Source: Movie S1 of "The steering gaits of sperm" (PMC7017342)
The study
A review, with some new data and calculations, on how sperm of different species differ in shape and in flagellar beat, and how changes in the beat could let a sperm cell change direction. Its own beat analysis uses sea urchin and human sperm.

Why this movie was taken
It accompanies the introduction, which compares sperm shapes across species. It shows sperm of the fruit fly Drosophila melanogaster, whose flagellum is about 2 mm long. No genotype, treatment or fluorescent marker is stated. The picture is a single greyscale panel, bright objects on a dark background; the paper describes dark-field microscopy for its sperm imaging but does not say so specifically for this movie. The other bright specks and round objects are not identified. Scale bar 100 µm. No clock is printed and the frame interval is not given; about half of the file's frames appear to be repeats. The match to movie S1 rests on the text and frames, as the caption is only generic.

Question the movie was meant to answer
How do these very long sperm move, and what does the flagellum do over time?

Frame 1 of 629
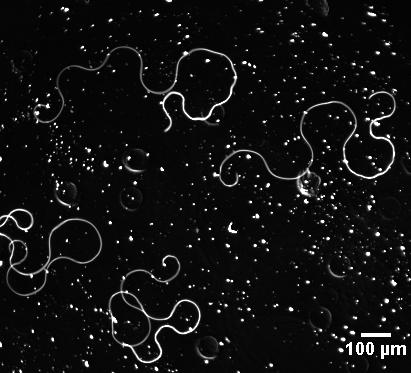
Four sperm of *Drosophila melanogaster* lie in view, one partly outside the field, each almost all flagellum. From other work, the needle-like head is only about 10 µm long, and the roughly 2 mm tail carries a 9+9+2 axoneme flanked by two mitochondrial derivatives running along most of its length. Dyneins anchored along the microtubule doublets slide them past one another; because the doublets are tied together, sliding becomes bending, and coordinated switching of dynein activity sends bends along the tail. Such a long tail can hold many bends at once, and its motors need ATP throughout. In the female reproductive tract, labelled fly sperm were seen to move almost always tail-first (PMC3098850).

Here the flagella have open space and hold alternating left and right bends, from tight curves under 100 µm across to loops near 200 µm, with hooked ends on several. That fits waves caught mid-beat, though passive coiling would look similar in one still. Each tail is brighter along one part, perhaps because it is thicker there or closer to focus, and no head is distinguishable, so polarity is unknown. The movie will test whether bends travel, in which direction, and whether they move the whole cell or only reshape it.

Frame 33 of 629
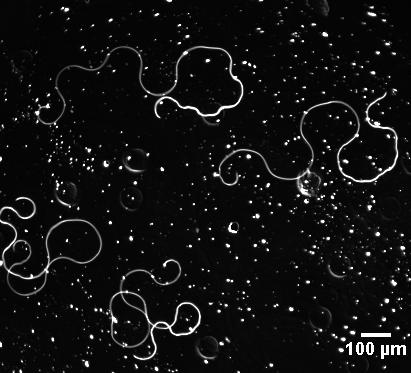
These sperm are actively beating, but mainly in one part of each flagellum. In the three whose bright free end can be followed, bends run along the brighter stretch toward that end and leave there. In the sperm next to the textured round body, the terminal loop unrolls and disappears while the opposite bend behind it moves up to take its place. That order rules out passive coiling for this stretch and suggests dynein activity switching in sequence along the axoneme.

Small ripples, tens of micrometres long, ride on the broad loops, and one can be followed along this sperm toward the same end. Superimposed large and small waves are known in other insect sperm.

The dimmer stretches barely change, so the cells reshape without clear net travel. Those regions may be quiescent, or held by surface contact or drag. The match between brightness and beating hints at a regional difference, in structure or depth, but without a visible head the waves cannot be called headward or tailward.

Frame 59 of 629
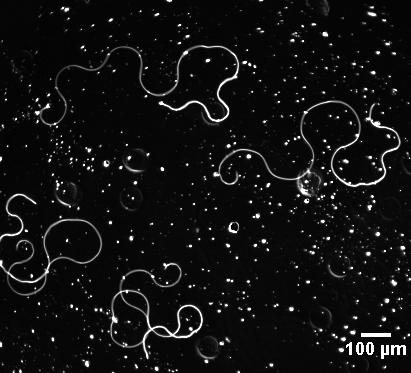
The sperm keep sending bends toward their bright free ends, and some small ripples now grow into full bends on the way. In the uppermost sperm, a shallow dent in the broad loop deepens into a reverse bend tens of micrometres deep, and the lobe ahead of it shifts roughly 100 µm toward the tip while the terminal hook opens out. The sperm beside the textured round body develops a similar deep dent in its smooth outer arc. This blurs my earlier split between ripples and large waves: some ripples may be early bends, though fine ones persist on this cell.

Such growth fits a feedback in which curvature biases dynein activity between opposite sides of the axoneme, though drag and recoil could also steepen bends. In the sperm at the field edge, the hook unrolls and the opposite bend replaces it, as expected for a travelling wave.

The dim stretches still hold nearly fixed curves, so waves fail to start or spread there, or those regions are held. None of the cells clearly advances.

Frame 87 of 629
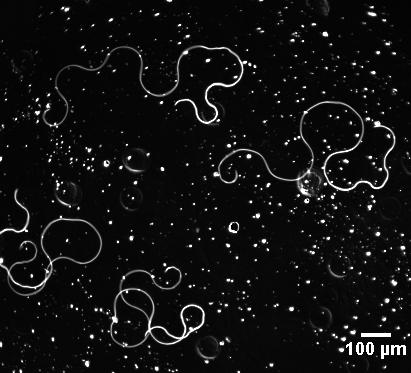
The sperm keep feeding new bends into their beating stretches, and the free ends are drawn back as those bends deepen. In the uppermost sperm, the reverse bend folds further, the lobe ahead of it shifts tipward, and the tip retracts roughly 50 µm and curls over, while a fresh shallow dent appears upstream on the broad loop. Beside the textured round body, fine ripples on the lower arc grow into a distinct dent and the terminal hook is lost, supporting the idea that some ripples are early bends. In the sperm at the field edge, the hook unrolls completely.

Tipward waves should push a flagellum the opposite way, so these cells are probably thrusting against their own quieter stretches. The broad loops where beating begins bulge outward slightly, as that predicts, though local bending could also do this. The dim stretches mostly hold shape, but some of their curled ends shift by about 10 µm, so they are not rigidly fixed. No cell clearly advances.

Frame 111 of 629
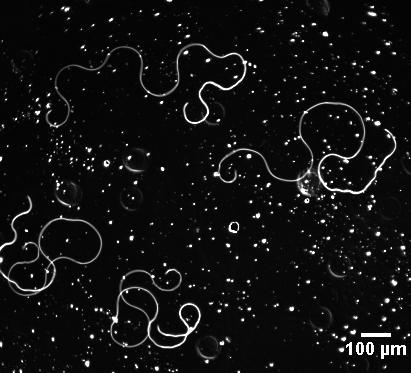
The sperm carry on sending bends tipward, but not every bend reaches the tip at full size. Beside the textured round body, the dent runs roughly 150 µm along the tail at about 8 µm per file frame, sharpening on the way, then flattens within about 150 µm of the tip and leaves an almost straight flank with fine ripples. Dynein activity may have collapsed or spread to both sides of the axoneme there, or elastic recoil near the lightly loaded tip may have opened the bend. So some ripples grow while some large bends fade.

In the uppermost sperm, the shallow dent on the broad loop deepens and splits it into two lobes, while the terminal lobe moves tipward and takes over the end.

The probable recoil is clearer: beside the round body, the start of the beating stretch shifts about 20 µm back from the tip, and an arc of the field-edge sperm bulges by a similar amount. In the lowest sperm, the bright free end emerges from an overlap, apparently drawn back. The dim coils absorb this with only small shifts, and no cell clearly advances.

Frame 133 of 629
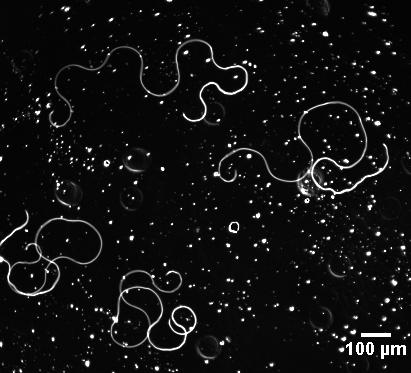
The sperm keep sending bends tipward, and the stretch feeding those bends is pushed back more clearly. Beside the textured round body, the first bright bend has moved roughly 20-30 µm away from the tip and now overlaps that body, the tip has drawn back about 50 µm, and the broad loop behind bulges. The lowest sperm's broad loop bulges by perhaps 15 µm. This fits tipward waves thrusting against compliant quieter regions, although local bending contributes.

On the sperm beside the round body, a train of ripples about 50 µm apart rides the outer arc and none becomes a full bend. So growth is not every ripple's fate, and two overlapping wave patterns remain plausible here.

In the uppermost sperm, the dent deepens into a full reverse bend, pinching the lobe ahead while the terminal hook opens. The lowest sperm's end winds into a coil under 100 µm wide, whereas the field-edge sperm's end straightens, so the tips are out of step, as expected if each cell sets its own rhythm.

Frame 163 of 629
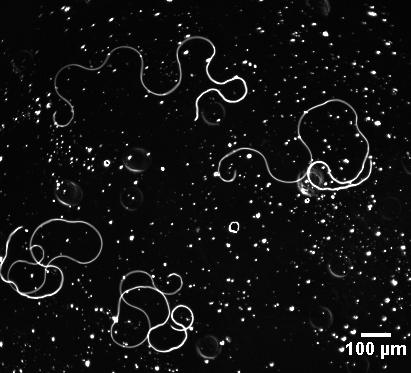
The sperm are starting bends well upstream on the broad loops as well as passing existing ones tipward. In the sperm beside the textured round body, a new dent appears in the loop's smooth flank, roughly 0.6-0.7 mm along the tail from the tip, and deepens. So the active stretch reaches further than the brightest part; my link between brightness and beating was too strict. Active bending there is likely, but buckling under backward thrust could also produce the dent. Its tip draws back another 60 µm or so, while the stretch behind swings against the outer arc, whose ripples become less distinct.

The field-edge tip straightens, hooks over, straightens and begins hooking again within about 25 file frames, whereas the uppermost tip only opens one hook as its next reverse bend deepens. That suggests separate rhythms rather than a shared drive.

In the lowest sperm, the loop bulges and the bend ahead tightens, yet the terminal coil persists, perhaps held by drag or contact. The dim ends barely move.

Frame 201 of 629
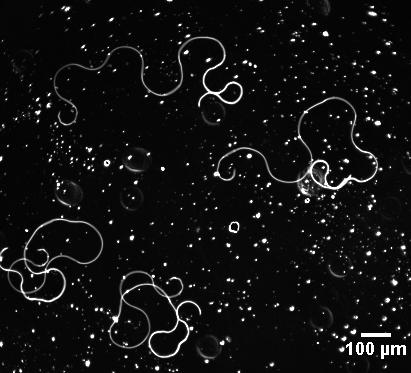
The sperm are gathering tail length into deeper bends, which draws their free ends back. Beside the textured round body, the upstream dent grows into a full reverse bend, the lobe ahead bulges about 25 µm, and the tip withdraws roughly 90 µm along the arc. Steady deepening favours an active bend, but buckling under backward thrust remains possible. A tail of fixed length must retract when it folds, so tip retraction alone is weak evidence for thrust.

In the uppermost sperm, the reverse bend pinches the terminal lobe into a nearly closed loop whose sides meet or cross. In the field-edge sperm, a ripple on the lower arc becomes a sharp reverse bend, while the tip again hooks and straightens repeatedly.

The lowest sperm's terminal coil finally unwinds, so any restraint there was temporary. The field-edge cell's small dim coil also opens, apparently at its far end, and the adjoining flank shifts about 25 µm. That end is therefore compliant or weakly active, although overlaps make tracing uncertain.

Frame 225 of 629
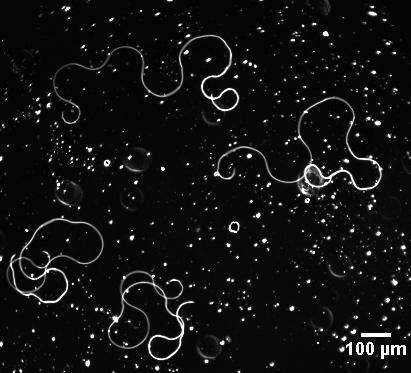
The sperm now carry an upstream bend toward the tip, which makes passive buckling a less likely explanation for the dent beside the round body. That reverse bend deepens and moves roughly 30-40 µm tipward. Nearer the tip, one of the shallow undulations on the outer arc becomes a second reverse bend, leaving a distinct lobe between the two. This spatial alternation fits dynein activity switching sides along the axoneme, though compression could still help steepen the bends. Folding draws the tip back about 70 µm, and the terminal bend closes into a loop over the body.

In the uppermost sperm, the reversed hook shrinks and leaves the tip, so the pinched loop becomes the terminal bend while the lobe behind it bulges by about 20 µm. The field-edge sperm loses its sharp reverse bend as its end swings into one broad arc: travel off the tip or local relaxation could explain that.

The lowest sperm opens its terminal hook while its upstream flank bends inward. The dim ends still shift only slightly, and no cell clearly advances.

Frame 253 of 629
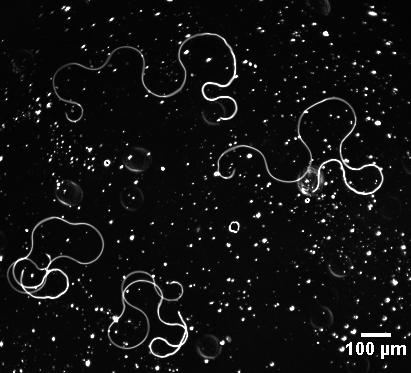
The sperm now show both ends of a bend's life: folds tighten upstream while older ones unroll at the tip. Beside the round body, the terminal loop opens, the end briefly runs almost straight, and the opposite bend behind becomes the new terminal curve. Meanwhile the upstream reverse bend deepens, moving that flank inward about 20 µm and pinching the outer lobe until its sides cross.

In the uppermost sperm, the terminal loop that had closed on itself reopens as the reverse bend behind sharpens, so crossing did not lock the tail. Bends probably persist while dynein remains biased to one side of the axoneme, then release as the wave reaches the free tip, where elastic recoil may help.

The lowest sperm's flank folds inward as its hook straightens and its tip withdraws roughly 60 µm. The field-edge tip curls inward, but overlaps obscure the source. Broad loops shift by 10-15 µm at most, and the dim ends remain nearly still, so beating again reshapes the cells without clear progression.

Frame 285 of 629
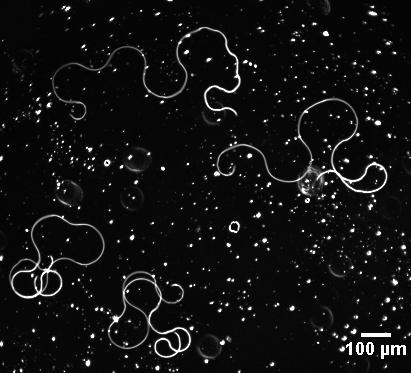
The sperm now carry the upstream folds far enough tipward to track one from birth. Beside the round body, the reverse bend that began as a dent on the smooth flank has moved perhaps 60 µm further along the tail, deepening as it goes. Its sustained travel strengthens the case for dynein activity propagating along the axoneme rather than passive buckling. The lobe ahead narrows until its two sides nearly lie together, while the terminal arc flattens and shrinks off the tip.

The uppermost sperm does all of this at once: its terminal hook unrolls, the reverse bend behind becomes terminal, and a fresh dent cuts into the broad loop, whose crest bulges about 20 µm. The flanks of the lowest and field-edge sperm fold inward, the lowest by about 30 µm as its tip winds into a coil.

The dim ends are not simply held. Since the start, the inflection beside the uppermost sperm's dim hook has crept from about 210 to 110 µm from that end, and the neighbouring arc has taken over the length. A bend is thus leaving the dim end at roughly 0.4 µm per file frame, opposite to the bright-end waves. The field-edge hook opens likewise. Slow dynein switching could do this, as could passive adjustment to thrust.

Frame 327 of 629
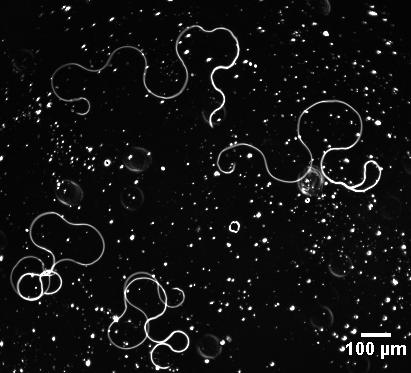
The sperm complete another cycle of bend birth and loss. In the uppermost one, the dent cut into the broad loop becomes a full reverse bend and travels tipward. The old hook shrinks off the tip, leaving a nearly extended end with a shallow wave, while a fresh dent opens at the loop's crest only about 40 file frames after the last. Its curves are broad upstream and tighter near the tip, yet the reverse bend holds about 4 µm per file frame as it goes, so slowing does not explain the crowding. More frequent starts probably do, since each bend then has less room before the next.

Beside the round body, the reverse bend moves another 35 µm sideways and the tip slides back about 100 µm along its own outer arc, so close contact does not stop it. The lowest sperm instead unwinds its coil into opposite lobes, and the field-edge flank folds inward by about 45 µm.

The uppermost sperm's dim hook keeps shortening slowly toward its own end. Tipward waves at the bright end still yield no clear progression.

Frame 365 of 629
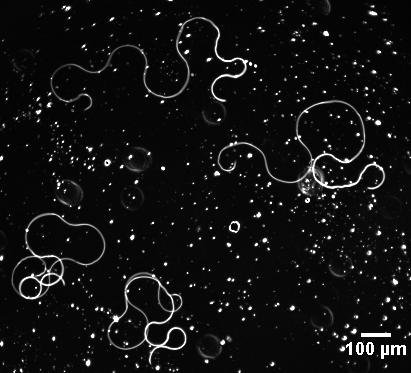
The sperm propagate bends along tails that slide back past them, so displacement in the field understates how far a wave travels. In the uppermost sperm, the reverse bend nearest the tip shifts only about 40 µm, yet the tail beyond it shortens from roughly 200 to 70 µm as the small end wave unrolls and the tip withdraws. My earlier travel distances taken against the field are therefore minimum estimates.

Upstream, that sperm's crest dent deepens and advances about 75 µm, narrowing the lobe ahead while the crest bulges roughly 25 µm, again compatible with backward thrust or local bending.

Beside the round body, the broad loop changes little overall, but its tipward edge tightens into a corner and the next lobe shifts about 25 µm over the body. Dynein-driven bending probably becomes concentrated there as the wave moves on. Its terminal loop opens, as does the lowest sperm's end, while the field-edge flank folds into a new lobe.

The uppermost cell's dim end swings about 35 µm as its hook shortens to less than 90 µm, so the slow unrolling at that end continues.

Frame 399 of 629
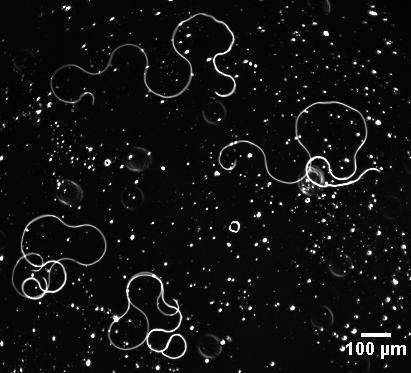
The sperm beside the textured round body starts a second upstream bend on the loop flank where I described the first, roughly 235 file frames after that flank first reversed its curvature. A narrow kink appears, stays nearly in place, then widens into a reverse bend that shifts about 45 µm tipward. Recurrence suggests a preferred initiation zone, perhaps where curvature has built up enough to switch dynein activity between opposite sides of the axoneme. The older bend ahead deepens by about 50 µm, and the terminal loop unrolls into a nearly straight, rippled end.

In the uppermost sperm, the crest dent becomes a full reverse bend, the lobe ahead advances about 75 µm, and the old end bend leaves the tip. The loop behind widens on both sides, so it gains tail length rather than only being pushed backward.

The lowest sperm instead closes its end into a loop, while the field-edge sperm's flank folds further. The uppermost sperm's dim end swings about 30 µm as its hook shortens to roughly 60 µm and the arc behind gains that length. This bend still moves about ten times more slowly than those at the bright end, and the opposite way.

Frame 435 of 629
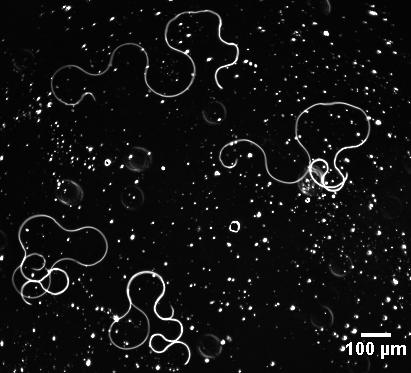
The sperm start new bends at irregular intervals. In the uppermost one, a dent appears near the loop's crest about 85 file frames after the previous one, which itself came only about 40 after its predecessor and followed a gap of nearly 200; beside the round body, the two upstream bends were about 235 apart. The new dent becomes a clear reverse bend within about 25 file frames, moving tipward as the terminal hook unrolls and the opposite bend takes over the end. So dynein switching here is not clocklike; local load, curvature or energy supply could set each start. The loop bulges about 25 µm away from the beating end, again compatible with backward thrust.

Beside the round body, the second upstream bend shifts about 70 µm sideways and deepens, narrowing the lobe ahead, while folding draws the tip back roughly 110 µm and the nearly straight end curves. Its repetition of the earlier bend's course favours a regenerating wave over chance buckling.

The lowest sperm's terminal loop unrolls; the field-edge coil also opens. The uppermost dim hook dwindles to about 40 µm, and no cell clearly advances.

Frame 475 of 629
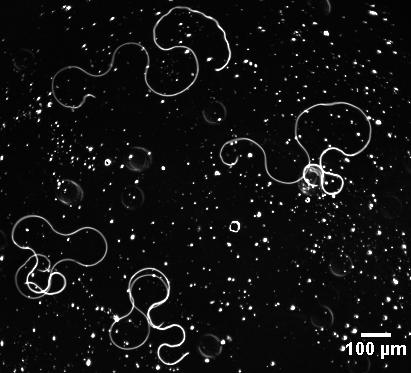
The sperm keep feeding bends tipward, and the lowest one shows how beating can displace a quieter stretch. Its upper loop parts into two strands up to about 25 µm apart: the bright beating stretch outside and the same cell's dimmer end inside, since the dim strand was continuous with this tail before they overlapped and the whole measures about 1.64 mm, like the others. Some brightness there was therefore probably overlap. The active flank folds inward, and the dim hooked end beside it shifts perhaps 40 µm and becomes largely hidden, more likely dragged along than beating itself.

In the uppermost sperm, the terminal bend unrolls, but a new dent near the crest runs roughly 100 µm tipward and flattens before becoming a full reverse bend, leaving a broad arc with fine ripples. So initiation does not guarantee growth. The loop bulges roughly 35 µm as the fold behind it tightens.

Beside the round body, the second upstream bend deepens about 50 µm further and the tip coils over that body. The field-edge flank folds into a new reverse bend.

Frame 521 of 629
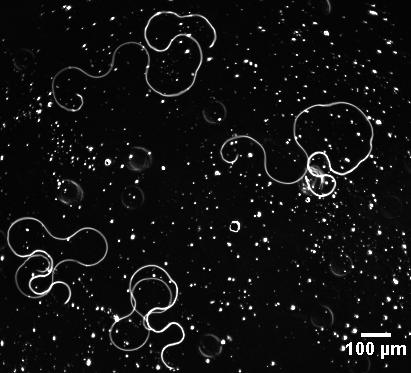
The sperm show that a ripple needs more than a local reversal to become a working bend. In the uppermost one, fine ripples keep running tipward along the broad arc, and one deepens briefly into a small reverse bend but relaxes again within about ten file frames. Meanwhile the fold behind shifts about 40 µm and the tip withdraws about 80 µm. Dynein activity probably has to bias one side of the axoneme over a long enough stretch for a ripple to grow.

This cell's dim end completes its slow change: the last outward flick disappears and the end curls inward with the adjoining arc, moving roughly 40 µm. The opposite bend has thus run off the dim end, as happens much faster at the bright tip. Slow dynein activity fits, though elastic rebound or thrust from the beating stretch is possible.

Beside the round body, the second upstream bend carries its lobe about 65 µm over that body as the terminal coil unrolls. The field-edge terminal loop opens too. In the lowest sperm, the paired strands separate to about 45 µm, the dimmer one moving inward as the active one bulges.

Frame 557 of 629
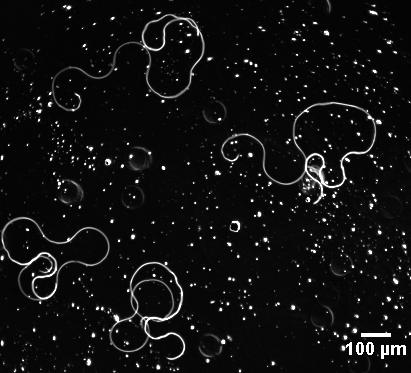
The sperm beside the textured round body starts another upstream bend, after roughly 140 file frames against about 235 between the earlier two, so its cycle is irregular. A slight ripple on the loop's lower flank, about 0.6 mm from the tip, becomes a deep reverse bend within about 25 frames and sets off a new lobe. The three bends began between about 0.6 and 0.7 mm from the tip, so initiation is probably a zone where curvature feedback on dynein reaches threshold, not a fixed point.

Ahead of it, that cell's terminal coil unrolls. The lowest and field-edge sperm also lose their last bend, the latter's tip withdrawing until overlap hides it. Their loops bulge 15-20 µm, compatible with backward thrust.

The uppermost sperm's older fold shifts about 50 µm as its tip retracts onto the loop crest, and the ripples on its arc stay shallow. A new dent instead appears further upstream, so the next bend may start behind the rippling stretch. The dim ends move only slightly, and no cell clearly advances.

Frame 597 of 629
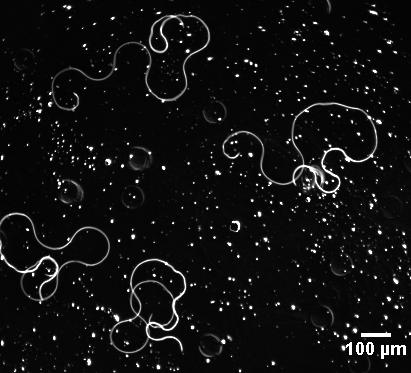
The sperm raise new upstream bends to full size while losing those at the tip. In the uppermost one, the dent further upstream, rather than the failed ripple, becomes the next reverse bend: it deepens steadily, moves about 35 µm along the flank, and leaves the crest as one smooth lobe. The two may compete, with dynein committed to one side of the axoneme across the lobe suppressing smaller ripples there.

Beside the round body, the third upstream bend shifts about 65 µm sideways and pinches the lobe ahead, repeating its predecessors' course, while the hanging end is drawn up into a terminal arc.

In the lowest sperm, a flank ripple becomes a reverse bend within about 20 file frames as the hook opens. It reaches the dimmer strand with little displacement of it, so they probably pass at different depths. That cell's dim end re-emerges, slightly curled.

The field-edge tip unrolls from the overlap and straightens as its loop bulges. Other dim ends barely move.

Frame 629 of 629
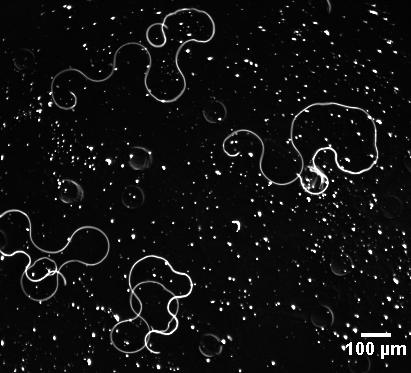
The sperm end the movie still passing bends tipward in all four cells. Beside the round body, the third upstream bend deepens by about 45 µm, its lobe slides over that body, and the terminal arc unrolls. The uppermost sperm likewise loses its end bend, so the loop behind becomes terminal, while the new reverse bend sharpens and the crest bulges about 25 µm. The field-edge flank folds into a reverse bend as its tip uncurls from over the dim coil, which stays put.

In the lowest sperm, the growing reverse bend crosses the dimmer strand without dragging it, supporting passage at different depths.

Repeated birth, travel and loss of bends points to dynein activity switching sides in sequence along each axoneme. The dim stretches have not stayed where they began: beside the round body, the dim arc has shifted about 65 µm since the start and its end about 50 µm, and the uppermost sperm's dim hook has unrolled and been replaced by the opposite bend. Still, over this movie beating mainly reshapes the cells. Restraint or poor coupling to open fluid could explain that; without a visible head, wave polarity remains unresolved.

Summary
Each *Drosophila* sperm propagates bends along one brighter stretch of its tail toward that stretch's free end. From other work, dynein slides axonemal doublets past one another; travelling bends imply that its activity switches sides in sequence, probably through curvature feedback.

No clock is given, so times are file frames. By frame 33, terminal loops unrolled and opposite bends replaced them. Beside the textured round body, the loop flank reversed its curvature about 0.6-0.7 mm from the tip near frames 149, 385 and 527, and each reversal grew into a large bend carried tipward. The uppermost sperm started bends near frames 91, 285, 325 and 411, and another dent flattened by 475. Folding repeatedly drew tips back, and broad loops bulged, possibly from backward thrust.

The dim stretches changed slowly but steadily. Beside the round body, the dim arc shifted about 65 µm; in the uppermost sperm, the dim hook unrolled completely by 521. All four cells were still beating at 629.

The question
The movie answers this partly. The flagellum generates successive reverse bends, carries them toward one free end and releases them there, with cells out of step and starts irregular. Large bends move about 2-4 µm per file frame.

It does not settle how these sperm swim. The mean tail positions of two traced cells shifted by only about 60-90 µm, under a tenth of their 1.65 mm traced length, mostly as the beating part swung. Beating without progress is known: in the male's seminal vesicle, heads stop while tails beat (PMC10786823). Heads cannot be distinguished, so waves cannot be called headward or tailward. Fly sperm move tail-first in the female (PMC3098850); if these did too, the dim end, toward which bright-end waves should push, would be the tail tip, but that is a guess. Without frame timing, frequency and speed are unknown.

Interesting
1. Bends also leave the dim end, slowly and in the opposite direction. In the uppermost sperm, the inflection beside the dim hook moved from about 210 to 40 µm from that end between frames 1 and 441, roughly 0.4 µm per file frame; hooks opened in the other cells too. The movement is fairly certain, its cause is not: slow dynein switching, elasticity or thrust from the beating stretch could each do it. Laser-cutting the tail between the regions would test whether it needs the fast beat.

2. Small dents beside the round body ran at about 8 µm per file frame, and fine ripples probably faster, against 2-4 for large bends. Some grew, others faded. They may be a second wave mode or bends below a growth threshold. High-speed curvature maps at varied ATP or viscosity could separate these.

3. Upstream bends recur in a similar zone beside the round body, at roughly 235- and 140-frame intervals. This suggests local initiation with variable timing, from only three events. Longer timed recordings with labelled heads, plus imposed local bending, would test whether curvature triggers initiation and reveal the zone's position relative to the head.

